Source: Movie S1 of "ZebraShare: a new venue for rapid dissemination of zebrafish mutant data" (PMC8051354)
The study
The authors present a ZFIN service for sharing information on zebrafish mutant lines, with example mutants. One is ctnnd1 (uab302, a 31 bp CRISPR deletion); the gene encodes p120-catenin and was knocked out because its locus is associated with neuropsychiatric disorders.

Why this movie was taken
It is part of the basic description of how embryos of the ctnnd1 line develop. Many live embryos of one clutch are filmed together in a single field, in colour, with no stain or fluorescent marker, using an iPhone 8 in time-lapse mode mounted on a Zeiss Stemi 2000 stereo microscope. The recording runs from about the 4-6 somite stage to the 12-14 somite stage. The clutch probably comes from heterozygous parents and so would mix wild-type, heterozygous and homozygous embryos, but the cross is not stated for this movie and individual embryos are not labelled by genotype. Frame interval, total duration and scale are not given; no clock or scale bar is visible in the first and last frames.

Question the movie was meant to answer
How do the embryos of a ctnnd1 clutch develop during segmentation stages, and do individuals differ from one another in appearance or timing?

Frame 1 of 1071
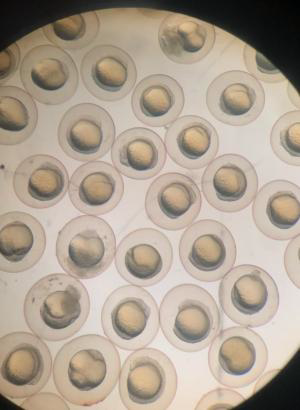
Each zebrafish embryo develops inside its own fluid-filled chorion, feeding on a large yolk cell while its body axis lies curved around that yolk. During segmentation, a clock in the presomitic mesoderm sets off somites in pairs from head to tail, while cell convergence, rearrangement and tissue compaction lengthen the mesoderm behind them, with little new volume added at the tail (PMC7612712). These movements need cells to hold together yet keep exchanging neighbours. p120-catenin, the ctnnd1 product, supports both: in vertebrate cells it binds the juxtamembrane region of classical cadherins, slows their endocytosis and tunes Rho-family GTPases (PMC11532153). The clutch therefore tests whether losing it disturbs adhesion, shape or pace, although maternal product could mask an early zygotic loss.

Most embryos have already finished gastrulation: a denser band of embryonic tissue wraps a rounded, intact yolk, with thickened ends probably marking head and tailbud, consistent with the stated 4-6 somites. Individual somites are not resolved. A minority are already abnormal. One, left of the clutch's centre, is pale and hazy under a loose cap of tissue. Below it, another has dark, disorganised tissue bulging from its side and loose material in the chorion. A third lies beside a cloud of debris, a fourth has an indented, lobed yolk and no clear axis, and a fifth carries a small grainy tuft at one end of its yolk. Such shedding could reflect weak adhesion, but poor egg quality or damage would look similar, and genotype is unknown.

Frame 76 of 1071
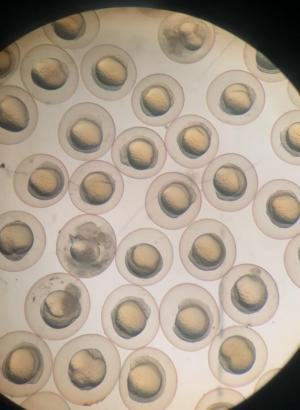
The pale, hazy embryo left of the clutch's centre ruptures here, and its yolk cell spills much of its contents. The failure has two steps. Early in the interval its loose cap lifts and frays while the yolk pushes a dome up into it. The yolk then holds for some forty frames. Close to the end it tears on one side, beside material it had already shed; a sheet of contents sweeps around the inside of the chorion, which stays intact, and the yolk left behind rounds up into a smaller ball. Slow decline followed by sudden tearing fits failure of a membrane or enveloping epithelium holding in a large, pressurised yolk cell. Weak cadherin adhesion could contribute, but poor egg quality could produce the same lysis.

The embryo with the side bulge stays intact, so the abnormal embryos are not failing together. The healthy-looking siblings barely change, as expected: at the usual rate of about two somites per hour, this stretch probably covers less than one new somite pair.

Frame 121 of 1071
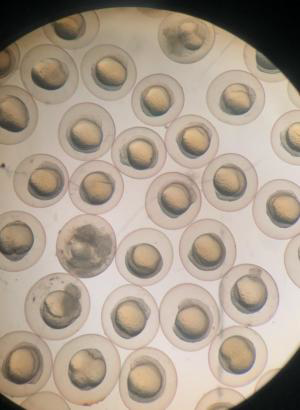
The embryo that died is now breaking down inside its chorion. Its remaining yolk mass shrinks and loses its clear edge, most quickly just after the collapse and then slowly, while the material around it thickens into dark, opaque clumps. Light passes through intact yolk and living tissue, so this darkening means the contents now scatter light. Yolk proteins released from the cell probably precipitate as they mix with the low-salt fluid, and dying cells coagulate among them. The debris stays inside because, in zebrafish generally, the chorion's pores pass water and small solutes but not yolk platelets or cell fragments; neighbouring embryos show no visible harm.

The embryo with the side bulge and the one with the lobed yolk keep their outlines, so their defects are stable for now and need not lead to immediate lysis. The healthy-looking siblings show no clear axis growth, and no difference in pace between them can be read yet.

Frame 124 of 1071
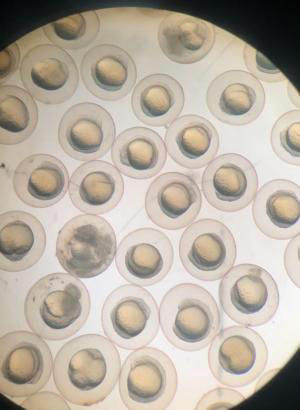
No embryo visibly changes over these three frames. If the clutch adds about eight somite pairs during the whole recording, at the usual two or so per hour, this step lasts under a minute. A new somite pair takes roughly half an hour to appear, and axis extension is similarly slow, so the healthy-looking siblings keep the same band of tissue around the yolk and nothing can be said about differences in pace.

The dead embryo's coagulated clumps and yolk remnant also hold their shape, which fits the fast phase of its breakdown being over. The embryos with the side bulge and the lobed yolk remain intact. All the embryos and the background brighten together, so this is the phone's exposure adjusting rather than tissue or yolk becoming more transparent.

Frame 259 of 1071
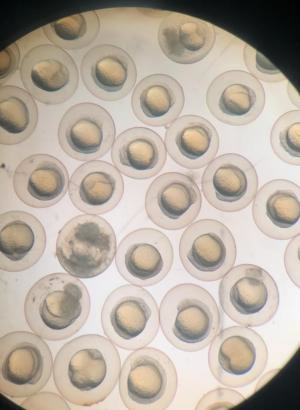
The dead embryo's remains keep separating into solid clumps and clearer fluid, slowly and without a second collapse. Clear pockets open around the sides of the yolk remnant as the haze there thins, while the dark mass above it stays compact. Suspended yolk and cell fragments are probably sticking together and settling inside the chorion, which extends the coagulation described earlier. In the debris-filled embryo the loose cloud similarly draws in to a compact clump beside a surviving yolk.

The tufted embryo is getting worse. Its grainy tuft, small at the start of the recording, gradually broadens into a blunt cap, and the yolk beneath looks flatter. Its cells may be loosening or swelling out of the epithelial cover, but a slight turn of the embryo could add to this. The side-bulge and lobed-yolk embryos stay intact.

At the usual rate, the healthy-looking siblings would add about two somite pairs here, too little to resolve; their rounded yolks and tissue bands persist, with no readable difference in pace.

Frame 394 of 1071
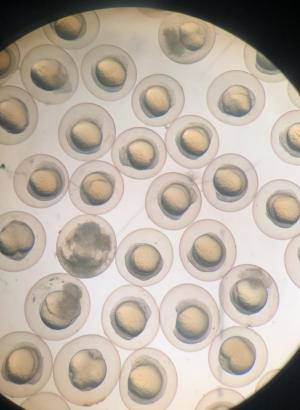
Tissue loosening is now spreading in the sick embryos. The tufted embryo's cap fans out gradually into a broad, grainy fringe, which continues the earlier broadening and makes a simple turn less likely. In the side-bulge embryo, the opaque tissue creeps further over the yolk. An upper-left embryo joins the abnormal list: haze darkens one side of its yolk, then pushes outward as a soft bulge. Cells there are probably swelling, dying or losing contact under the enveloping epithelium. Weak cadherin adhesion fits, but so does general ill health.

The dead embryo's dark mass no longer stays compact; it spreads over the yolk remnant, probably as loose coagulum slumps and settles.

In a sibling just above the dead embryo, a curved fold moves across the yolk until it frames a smaller round area, and a left-edge embryo's yolk notches deepen. Embryo rotation or yolk constriction could explain either. Most other siblings keep intact yolks, with no readable difference in pace.

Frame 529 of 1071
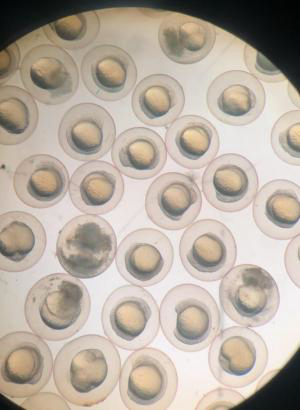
The tufted embryo is now breaking apart, making it the second to fail in this movie. Its fringe first condenses gradually into a darker clump; then, late in the interval, its yolk shrinks and loses its smooth outline while grainy haze spreads through the chorion. Detached cells probably died and coagulated before the yolk cell's covering gave way. The loss is stepwise and slower than the first embryo's tear, so a large rounded yolk remains, suggesting a leak. Haze appears first along the yolk's flank and underside, away from the clump. The loosened tissue therefore came first in time but does not mark the breach, and either weak cadherin adhesion or general ill health could have thinned the covering more widely.

The upper-left embryo's bulge spreads as a diffuse plume, so it is probably shedding cells or contents too. The side-bulge embryo remains intact, though its opaque tissue darkens. The lobed-yolk embryo's indentations shift within a few frames, through turning or contraction.

The fold in the sibling above the dead embryo keeps drifting toward the rim of its yolk, where it still shows as a faint arc. A slow one-way drift over a smooth yolk favours rolling of the body axis over constriction. Most other siblings remain intact, without a readable difference in pace.

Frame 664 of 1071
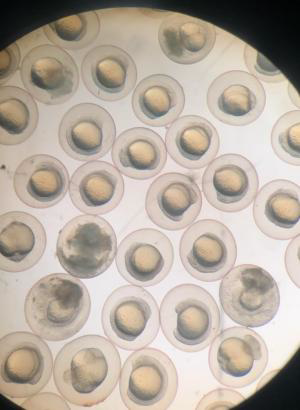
The side-bulge embryo now fails, the third lysis in this movie. It holds its outline, with a curved crease across its yolk, for about half the interval. Within a few frames, a ragged sheet then lifts off the pale yolk between the crease and the opaque tissue, the yolk shrinks, and grainy haze spreads through the chorion, thickening more slowly afterwards. The breach opens on yolk that still looked clear, beside the opaque bulge rather than inside it. The covering was therefore probably weak beyond the visibly dying tissue, although tension at the bulge's edge could also have torn it. The tufted embryo's yolk also keeps shrinking, in a second step, supporting a continuing leak.

Two more embryos start bulging at nearly the same time, early in the interval. The lobed-yolk embryo pushes out a pale side lobe, and the lower-right embryo, whose yolk was already notched, grows a similar lobe on the opposite side. Both yolks persist, so these are probably swollen, loosened tissue or fluid-filled blisters rather than lysis. Weak cadherin adhesion could explain this, but poor egg quality or osmotic stress could too, and genotype is unknown.

Most siblings keep smooth yolks and continuous tissue bands, with no readable difference in pace.

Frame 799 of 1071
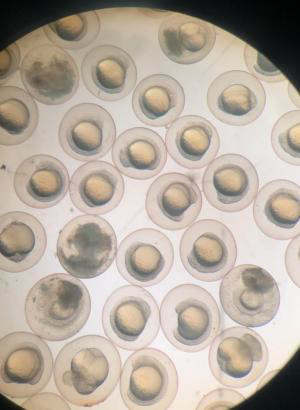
The upper-left embryo now dies, the fourth lysis in this movie. Its remaining dark flank of embryonic tissue fades early in the interval, after which shed material surrounds the yolk on both sides and the yolk dulls and flattens into an oval. It keeps a recognisable outline for about four-fifths of the interval. The outline then breaks within a few frames, streaks of material cross the chorion, and coarse, opaque clumps soon fill much of it. No round yolk survives. This is more complete than the earlier failures: the first embryo kept a rounded remnant just after its tear, and the tufted and side-bulge embryos still do. Loss of embryonic tissue all around probably left the yolk cell's membrane unsupported until it failed.

The lobed-yolk and lower-right embryos keep their side lobes and most of their yolk, so bulging does not lead straight to rupture. Roughly a quarter of the visible embryos are now abnormal or dead, which a recessive lethal mutation could produce, but so could poor egg quality; the sample is small and ungenotyped.

The other siblings' axes are now growing measurably: nearly all become slightly longer, by about one per cent, as head and tail ends extend beyond the yolk. Differences in pace between them cannot be read.

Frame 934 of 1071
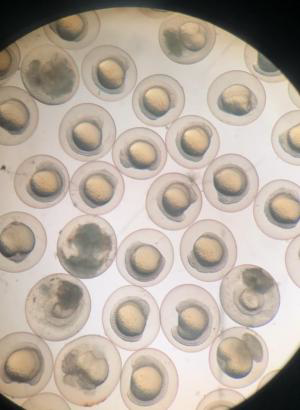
The lobed-yolk embryo is now failing, the fifth in this movie to do so. Its side lobe persists and the tissue at the lobe's base darkens beside a recognisable yolk for about nine-tenths of the interval. Then small blisters rise from the yolk surface just beside the lobe, coarse grainy material pours out there within about ten frames, the yolk loses its smooth edge and haze enters the chorion. A large part of the yolk remains, so this may be rupture caught early. Since failure appears next to tissue that had already bulged and darkened, the cells there probably stopped supporting the yolk cell's surface. The bulge therefore signalled danger, although it lasted long before rupture.

The lower-right embryo's lobe grows more opaque, but that yolk stays intact. Among the dead embryos, the upper-left one's debris gathers into smoother, denser masses. The side-bulge embryo's yolk remnant contracts beneath its clot, whereas the tufted embryo's small remnant no longer clearly shrinks, so its leak has probably stopped.

Most siblings stay intact and lengthen by roughly another one per cent. In one lower-centre embryo the tailbud begins to part from the yolk, showing that axis extension continues; differences in pace remain unresolved.

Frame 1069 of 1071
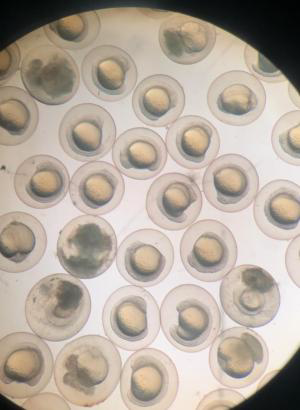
The healthy siblings' axes now extend visibly beyond their yolks. The lower-centre embryo's tailbud lifts clear, leaving a cleft between tail and yolk, and another embryo near the centre shows its head and tail ends jutting out similarly. Most siblings lengthen by a little under one per cent again, probably through continued convergence and tissue compaction, but somites remain unresolved.

The lobed-yolk embryo's rupture now looks like a leak that has slowed, much as in the tufted and side-bulge embryos, rather than a total collapse. Grainy material first spreads loosely beside its yolk, then draws together into smaller, darker clumps with clearer fluid around them, while a large rounded part of the yolk survives. Released yolk and dying cells are probably coagulating, and the yolk cell may have partly contracted around its breach or been plugged by the clot.

The lower-right embryo keeps its side lobe and its yolk, so loosened or swollen tissue has still not led to lysis there. The upper-right sibling keeps its creases but stays intact and lengthens, which argues against damage. The clutch therefore differs clearly in survival, not measurably in pace, and without genotypes those deaths cannot be assigned to p120-catenin loss.

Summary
Each embryo builds its axis around a pressurised yolk cell, adding somites at the front of the presomitic mesoderm while the tailbud extends behind. Both processes need cells that adhere yet rearrange, and an enveloping epithelium that keeps the yolk covered. Most siblings did this: their outlines lengthened by about four per cent from frame 124 to 1069, fastest after frame 664, as heads and tailbuds came to stand out from the yolk. In one lower-centre embryo the tailbud lifted clear by frame 1069. Somites never resolved.

A minority broke down one at a time: the centre-left embryo by frame 76, the tufted one by 529, the side-bulge one by 664, the upper-left one by 799 and the lobed-yolk one by 934. Opaque, swollen or loosened tissue appeared first, then the yolk leaked or burst and its contents coagulated inside the chorion. The lower-right embryo bulged but still held its yolk at the end. At the usual two somites per hour, the recording probably spans about four hours.

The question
The movie answers this partly. Individuals clearly differ in appearance and survival: frame 1 already shows several abnormal embryos, frame 124 one death, frame 799 four and frame 1069 five. Roughly a quarter of the visible embryos (about seven of thirty) end abnormal or dead, while the rest keep intact yolks and continue axis growth (frames 1 and 1069).

Differences in timing among the survivors are not answered. Their growth can be measured as a group, but embryos lie at different angles and somites cannot be counted. Nor does the movie show that ctnnd1 loss causes the deaths. The proportion is compatible with recessive inheritance, but the cross and genotypes are unknown, there is no control clutch, and poor egg quality remains possible. In mice, embryos lacking p120-catenin pass early gastrulation normally and die around mid-gestation (PMC7398255), so early yolk lysis is not an obvious outcome of losing it, although species may differ.

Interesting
First, tissue loosening precedes yolk failure, but the breach need not open in that tissue. The tufted embryo frays by frame 394 and leaks by 529 along its flank and underside; the side-bulge embryo tears on clear yolk beside its bulge. The covering may be weak more widely than it looks. Weakened cell adhesion or general cell death could cause this. The order is fairly certain, the cause is not. Membrane-labelled imaging with a death marker, genotyping each embryo and rescuing with ctnnd1 mRNA would test it.

Second, failures differ in completeness. The upper-left embryo leaves no round yolk, the centre-left one leaves a remnant that soon fades, and the tufted, side-bulge and lobed-yolk embryos keep remnants to the end (frames 799 and 1069). The yolk cell may partly reseal by actomyosin contraction, or clot may plug it; I am moderately sure of the difference only. Imaging labelled actin while puncturing wild-type yolks would help.

Third, the debris-filled embryo near the top keeps a yolk throughout, while its loose material becomes a compact clump by frame 259. The yolk cell may outlast loss of embryonic tissue, with shed cells reaggregating or coagulating. This is tentative; viability dyes and nuclear labels would distinguish them.

